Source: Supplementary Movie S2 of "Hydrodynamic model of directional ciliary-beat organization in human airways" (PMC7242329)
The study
The authors film cilia on human bronchial epithelium reconstituted in vitro from primary cells (commercial MucilAir cultures at the air-liquid interface, with basal, mucus-producing goblet and ciliated cells). They ask how ciliary beat directions relate to the flow of mucus above them, and build a two-dimensional flow model alongside.

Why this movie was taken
It is the raw footage behind the beat-direction maps of one figure. Bright field, x20 objective, no fluorescent marker, grey levels only. Three panels side by side, described as the same field of view: left, a culture with mucus being transported above the cilia; centre, 24 h after the left panel, mucus still present; right, 3 days after the mucus was washed out and replaced with culture medium. The panels carry no text labels or clock. Acquisition was at 40 frames per second; the whole movie lasts 2.5 s (100 frames). Scale bars 20 µm.

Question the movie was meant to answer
In which directions do the cilia beat across the field in each panel, and how do the three panels compare?

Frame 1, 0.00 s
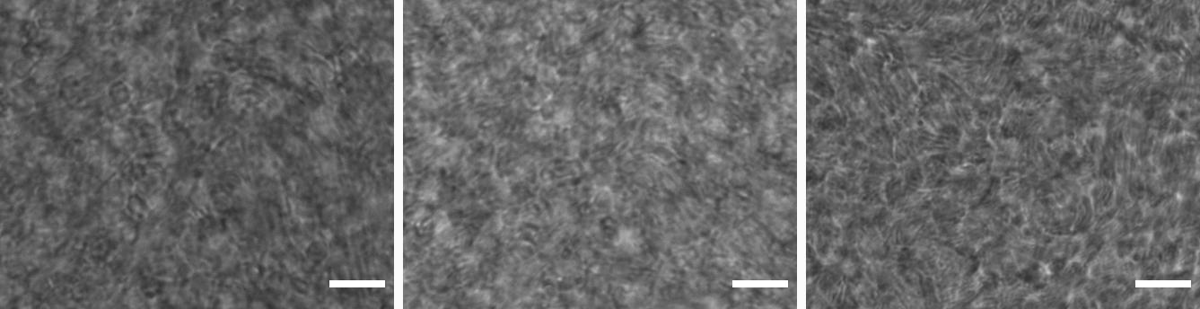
Multiciliated cells in this reconstituted bronchial epithelium carry dense carpets of motile cilia, and goblet cells between them secrete the mucus that the cilia push. In human airways generally, each cilium is about 6–7 µm long and beats several to some tens of times per second. Axonemal dyneins slide its microtubule doublets to produce a fast power stroke and a slower recovery stroke. The basal bodies set a cell's beat axis, and net transport requires neighbouring cells to share a direction. The experiment asks whether flowing mucus, by dragging on the cilia, helps impose that agreement, and whether it is lost three days after the mucus is replaced with medium.

In this first frame, a ciliated surface fills all three fields. Under mucus, on both days, the cilia show only as faint, short streaks and arcs among soft patches, probably because mucus scatters light or the focus differs. The washed culture shows crisper, fibre-like streaks, aligned over small neighbourhoods but turning from one to the next, so its ciliary carpet persists without mucus. A still gives at most a local axis, since a streak may be a bent shaft or a bundle of cilia; beat direction must come from the motion. With 25 ms between frames, each beat will be sampled only a few times.

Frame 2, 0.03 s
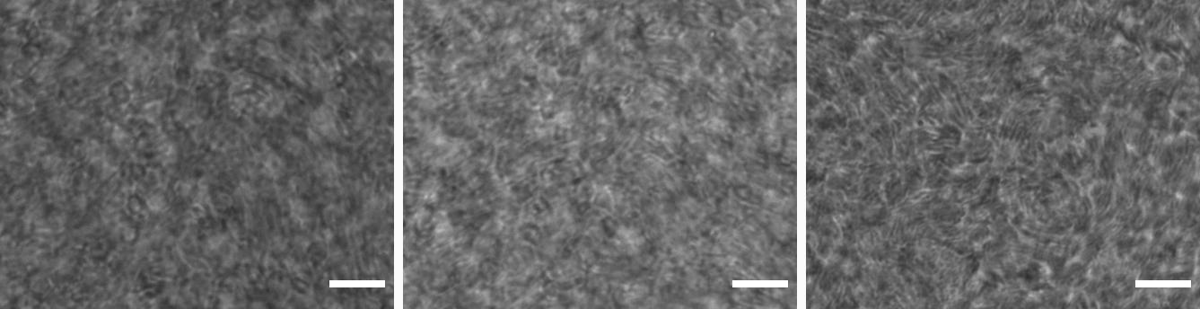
The cilia are beating in all three recordings: within 25 ms the fine streaks have been redrawn across each field, including the washed one, so three days without mucus has not stopped the dynein motors. In airway cilia generally, a tip sweeps several micrometres in this time, enough for much of a power stroke, so a streak cannot be safely matched to itself in the next frame. One step therefore shows movement but not its direction.

Under mucus at 24 h, short parallel streaks appear between features that barely move: bright and dark patches, a curved line and a small arch all stay in place. The beating shafts are thus probably seen against slower structures, such as cell borders, apical surface relief or mucus. This corrects my first note, which treated all the arcs as cilia. These patches show no clear drift, so mucus transport cannot be judged yet.

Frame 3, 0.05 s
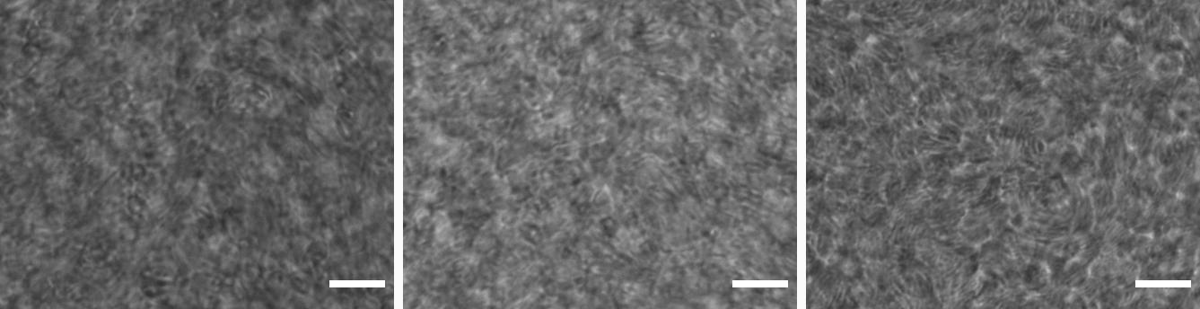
The cilia keep beating at 0.05 s, and again the shafts have taken new positions while the epithelium under them holds still. In the 24 h mucus culture, the small arch stays put but its limbs change: the left one now shows as two fine parallel lines and the right one meets a sharper peak. The limbs are several micrometres long, close to ciliary length, so they are probably bent cilia or small bundles caught at a new phase. I was therefore too quick to count the arch among the slow structures, although the dark spots and curved line near it still qualify.

Those fixed features moved less than about a micrometre. Mucus carried at tens of micrometres per second would shift no further in 25 ms, so transport remains untested. The washed culture's streaks also change, still in locally aligned groups whose axes differ, but three samples do not separate power from recovery strokes.

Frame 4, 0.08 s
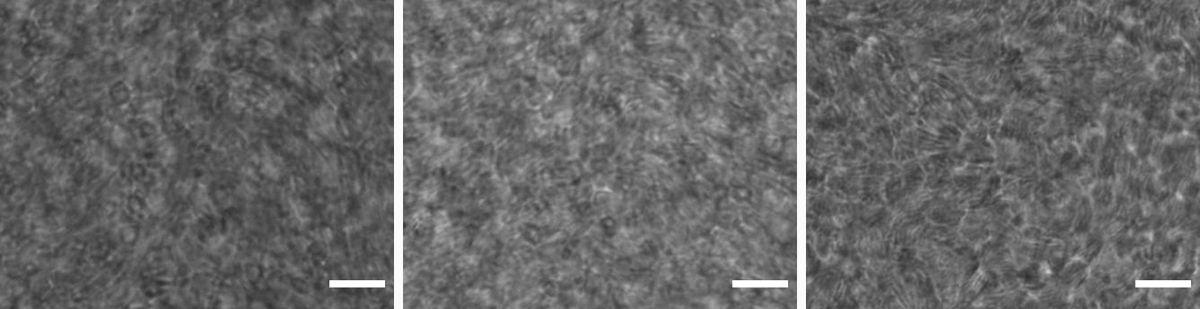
The cilia go on beating in all three recordings, and their fine streaks have been redrawn again while the slower structures stay in register. Under mucus at 24 h, a broad chevron of fine parallel lines blurs into a softer slope within this single step, and a group of parallel streaks elsewhere is replaced by a differently placed one. The chevron spans well over 10 µm, more than one cilium, so it is probably many shafts bending in similar phase, perhaps across more than one cell. Nearby, a faint ringed patch and a dark-edged, box-like outline hold position to within about a micrometre, so they are probably epithelial relief or mucus that is nearly still.

In the washed recording, streaks now border darker, roughly cell-sized areas and still change axis between neighbourhoods. Local alignment therefore persists without mucus, but I cannot read which way each group strokes. At typical airway frequencies, these 75 ms cover only about half a beat to one beat.

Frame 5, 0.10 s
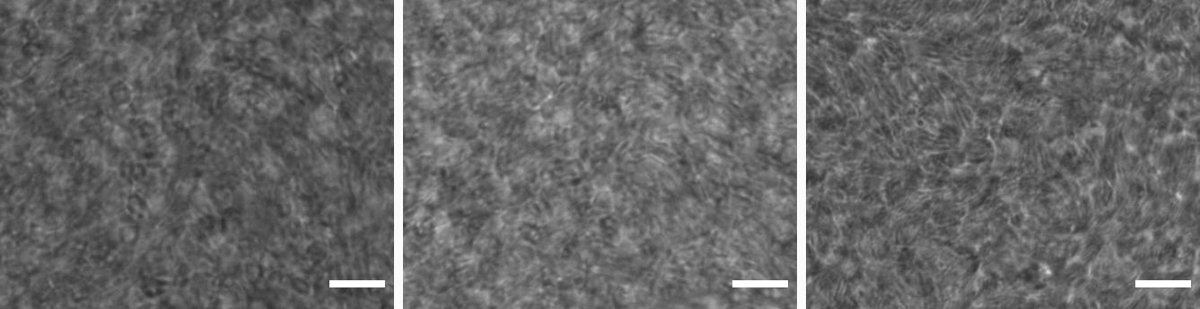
The cilia keep beating in all three recordings, and at 24 h under mucus one patch has now come round to the posture it held at 0.00 s. Where the chevron had softened at 0.08 s, crisp fine parallel limbs stand again, with nested arcs curving away below and parallel streaks running across its axis on one side. The arch and the streaks beside it match their 0.00 s arrangement better than the 0.05 s one, so a full beat probably takes about 0.1 s here, near 10 Hz. The chevron outline at 0.05 s would then be a different part of the same beat, when the bundle has a similar outline but its shafts lie elsewhere. One recurrence at this sampling is weak evidence.

Meanwhile, a bright hooked feature a few cilium lengths away fades to a blur, so this patch does not set the phase for the whole field. The ringed patch and bright spot nearby stay put, so mucus drift remains unresolved. In the washed recording, streaks change again but keep their locally aligned, varying axes.

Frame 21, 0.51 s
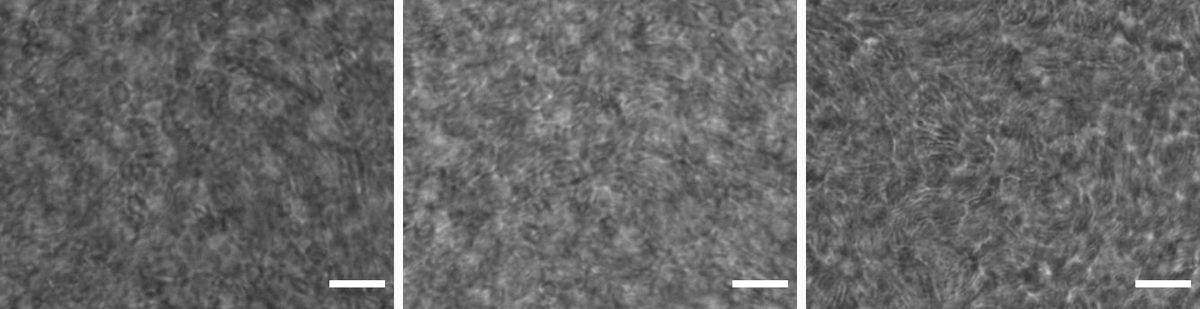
The cilia hold a steady rhythm 0.4 s later, but the rhythm differs between the recordings: slowest under mucus on the first day. There, shaft patterns recur best after 0.13–0.15 s, about 7 Hz; under mucus at 24 h, after about 0.1 s, near 10 Hz; in the washed state, after slightly less than 0.1 s, near 11 Hz. Faster multiples would look the same at this sampling, but near 30 Hz is unusual for human airway cilia. Mucus alone does not explain the slow first-day beat, since mucus is also present 24 h later.

The arch patch at 24 h shows the cycle directly: its chevron is flat at 0.40 s, sharply peaked at 0.43 s, rounded at 0.45–0.48 s and flat again at 0.51 s, and the oblique streaks beside it weaken and partly return.

The ringed patch and bright spot have moved by less than 0.1 µm, so they are probably epithelial relief, not flowing mucus, which may lack contrast or lie out of focus. The washed cilia keep their mosaic of local axes; stroke direction remains unreadable.

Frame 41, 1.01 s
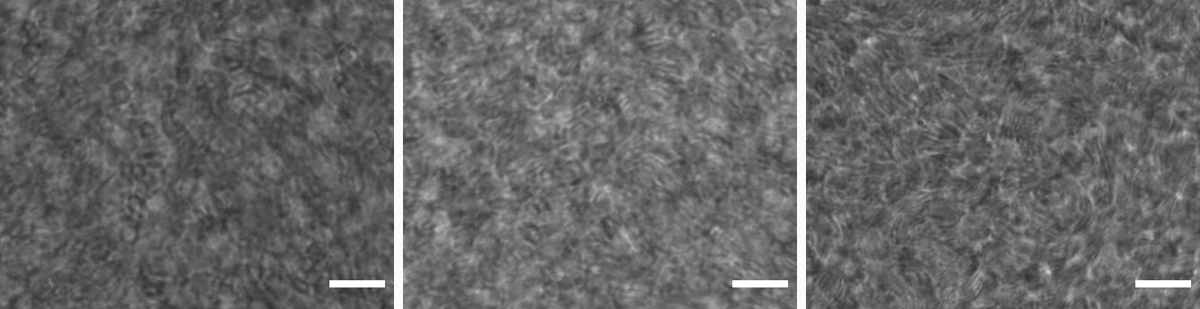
The epithelium stays in the same steady beating state half a second later, about three to four beats on the first day and five at 24 h. Shaft postures differ from 0.51 s, but the ciliated patches keep their places and local axes. This is expected: basal bodies are anchored in the apical cytoskeleton, and in ependymal cultures cilia were found aligned after three days of imposed flow (PMC7790191), so any effect of mucus on direction must be sought between recordings, not within this clip.

Under mucus, one spot roughly 13 µm across flickers only about half as much as its surroundings, at the same place on both days. It is probably a cell with few or no cilia, perhaps a goblet cell, and it shows that the two mucus recordings follow the same cells. At 24 h, the arch shows fine parallel limbs at 0.91 s, lies flatter by 0.98 s and has them again at 1.01 s, again about 0.1 s per beat.

The ringed patch and bright spot are still within 0.1 µm of their earlier places, so they are not flowing mucus. The washed cilia keep their mosaic of axes; stroke direction remains unreadable.

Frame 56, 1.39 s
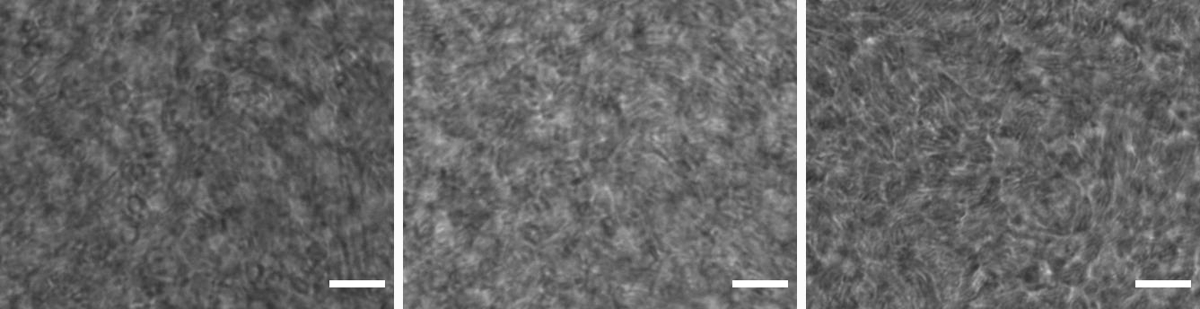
The epithelium is still in the same steady beating state, and neighbouring patches of cilia in the 24 h mucus culture now appear to share a similar rate. The arch patch slopes with a dark line along its flank at 1.29 s, shows fine parallel limbs at 1.31 s, softens by 1.34 s and regains the dark-flanked slope at 1.39 s. A small hooked feature a few cilium lengths away blurs at 1.34 s and returns, and short parallel streaks nearby also look alike at 1.29 and 1.39 s. This third sequence again supports about 10 Hz. A beat near 30 Hz would look the same at 40 frames per second, but is faster than usual for human airway cilia.

The ringed patch remains in place, so mucus transport is still unseen. Under mucus on the first day, long parallel streaks emerge near one margin, probably aligned shafts. The washed culture keeps its mosaic of axes.

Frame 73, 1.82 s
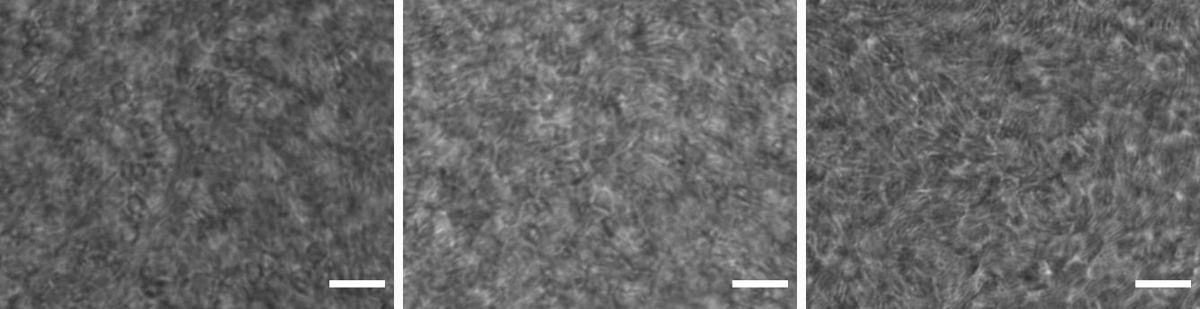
The epithelium holds the same steady beating state, with cilia cycling through postures on fixed, locally set axes in all three recordings. On the first day under mucus, the beating also shows a direction of travel: near the margin with long parallel streaks, the beat's phase passes sideways across the shafts, from the margin inward. Many cilia are therefore staggered in phase in a consistent order, as in a metachronal wave, although shafts swinging sideways in their recovery stroke could look similar. The same direction is weaker at that place at 24 h. Phase travel does not tell which way the power stroke points.

At 24 h, the arch patch is rounded at 1.72 s, sharper at 1.74 s, flatter at 1.77 s and peaked at 1.79 s, but at 1.82 s it matches its 1.72 s posture poorly, so single cycles vary around the mean rhythm. A long oblique bundle beside it brightens at 1.79 s and weakens by 1.82 s, as nested arcs stand out in a neighbouring patch.

The first-day marginal streaks are fainter at 1.82 s, probably a different beat phase, not lost alignment. The hooked feature stays in place, and the washed cilia keep their mosaic of axes.

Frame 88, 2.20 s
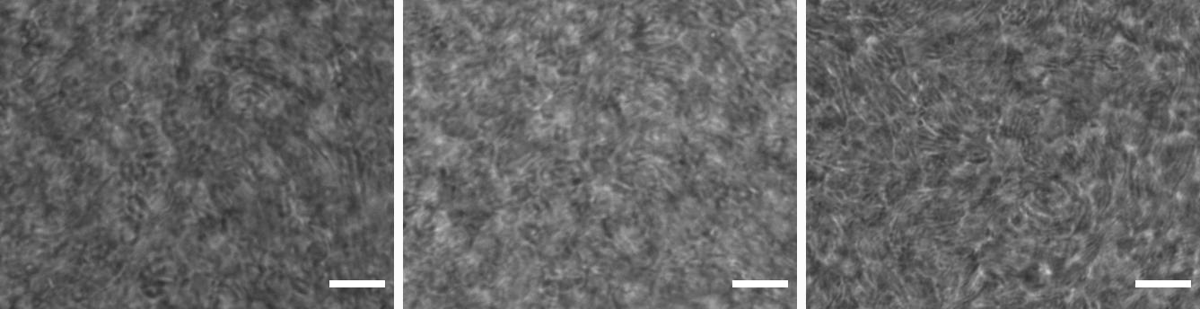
The epithelium keeps the same steady state: the cilia in all three recordings go on beating in fixed patches. Under mucus on the first day, the long parallel marginal streaks that were faint at 1.82 s are clear again, supporting the reading that they had changed beat phase and not lost alignment.

At 24 h, the arch patch is rounded at 2.12 s, sharply hooked at 2.17 s and flat by 2.20 s. It closely resembles its 2.10 s posture, and the oblique streaks beside it also return in similar positions, though fainter. Both patches thus complete a beat in about 0.1 s, so near 10 Hz remains the best reading for each. The dark and bright spots nearby stay put, so mucus transport remains unseen.

In the washed recording, concentric arcs roughly 20 µm across stand out in one neighbourhood at 2.20 s. They flicker at about the beat rate and keep their curvature when the unchanging background is set aside, so they are probably beating shafts whose axes curve around a point, not diffraction from a static object. The axes turn through about half a circle there; a closed swirl is not shown, and stroke direction remains unreadable.

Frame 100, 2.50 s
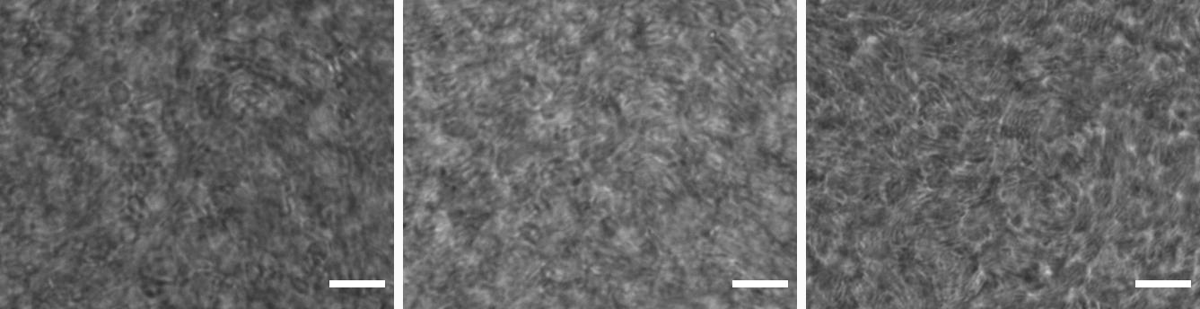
The epithelium ends the clip in the same steady beating state, with the same ordering of rates as earlier: slower on the first day, faster at 24 h and after washing. Under mucus at 24 h, one patch of nested arcs slopes gently at 2.40 s, breaks into wavy pieces at 2.42 s, rounds up at 2.45 s, softens at 2.47 s and regains its slope at 2.50 s. This again fits about 10 Hz. A small double arch beside it stands out only at 2.47 s, so neighbouring cilia are at different phases. The ringed patch and bright spot still hold position, so mucus transport was never visible here.

In the washed recording, the concentric arcs of 2.20 s have weakened while nearby relief persists, as expected if they are cilia on curving axes passing through another phase.

Over 2.5 s, then, cilia beat on fixed local axes in all three recordings. The difference lies between them: under mucus the axes bend smoothly across the field and are similar on both days, while after washing they change over roughly a cell or two. This fits mucus helping to align the beat, but one washed field cannot prove it, and streaks give axes without the sense of the power stroke.

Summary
Multiciliated cells in airway epithelium drive mucus by the dynein-powered beating of apical cilia. Anchored basal bodies fix each cell's beat axis, and net transport requires neighbouring cells to agree on direction. Here the cilia beat steadily in all three recordings from 0.00 to 2.50 s, at about 7 Hz under mucus on the first day, near 10 Hz under mucus 24 h later and near 11 Hz after washing; faster multiples would look the same at this sampling but are unlikely. At 24 h, shafts in one patch returned to similar postures after about 0.1 s (0.40–0.51, 0.91–1.01, 1.29–1.39, 2.10–2.20 s). The strip sampled by the kymograph, at the edge of the washed field, also flickers near 10 Hz, without drift. Every field's fixed structures stayed within 0.1 µm, and no beat axis changed within the clip, as expected if reorientation is slow: in ependymal cultures, cilia were found aligned after three days of flow (PMC7790191). Mucus transport was never visible here. In the paper's sped-up companion movie of the mucus-covered field, material moves only about 4 µm per frame at 150 times acceleration, so at ordinary playback rates the shift in 2.5 s would probably be under 2 µm.

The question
The movie answers the question for beat axes, but not for the sense of the power stroke. Under mucus, the axes bend smoothly across the field, from oblique on one side, through an arch, to steeply inclined on the other, and are flatter on average at 24 h. The two mucus recordings register onto the same cells, with local axes typically differing by about 16°. After washing, the axes form a finer mosaic: axes 20 µm apart agree strongly under mucus (0.66 and 0.74, where 1 is parallel) but weakly after washing (0.26). Blurring all three equally narrows this difference without removing it (0.61, 0.69 and 0.35). Over half of the mucus field the axes also lie roughly along the mucus path in the companion movie; elsewhere they fit it less well. Long-range alignment is thus present with mucus and weaker without it, which fits mucus helping to align the beat. I could not match the washed field to the other two, so reorientation of the same cells is not shown, and without a time-matched culture left under mucus washing cannot be separated from elapsed time.

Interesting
The beat was slower on the first day than 24 h later, though mucus was present both times. Temperature, mucus thickness or recent handling could explain it. The difference is clear, its cause is not. Filming one field hourly at fixed temperature while changing mucus viscosity would test this.

On the first day, the beat's phase travelled from one margin inward, sideways across the shafts, throughout the clip; it was weaker at the same place at 24 h. It may be a metachronal wave, or shafts swinging sideways in recovery. The direction is consistent, the mechanism uncertain. Filming at 200 frames per second or more, with tracer beads, would separate them.

In the washed field, axes curve through about half a turn around one neighbourhood (clearest at 2.20 s, but present throughout). Because the arcs flicker with the beat, cilia are more likely than static diffraction. Beads and basal-foot staining could show whether this drives a local vortex.

Cilia look crisper after washing. Mucus may scatter light, or its removal may change how the shafts bend or how deep they lie, but focus could also explain it. Imaging the same cells just before and after washing, with matched focus, would separate optics from posture.

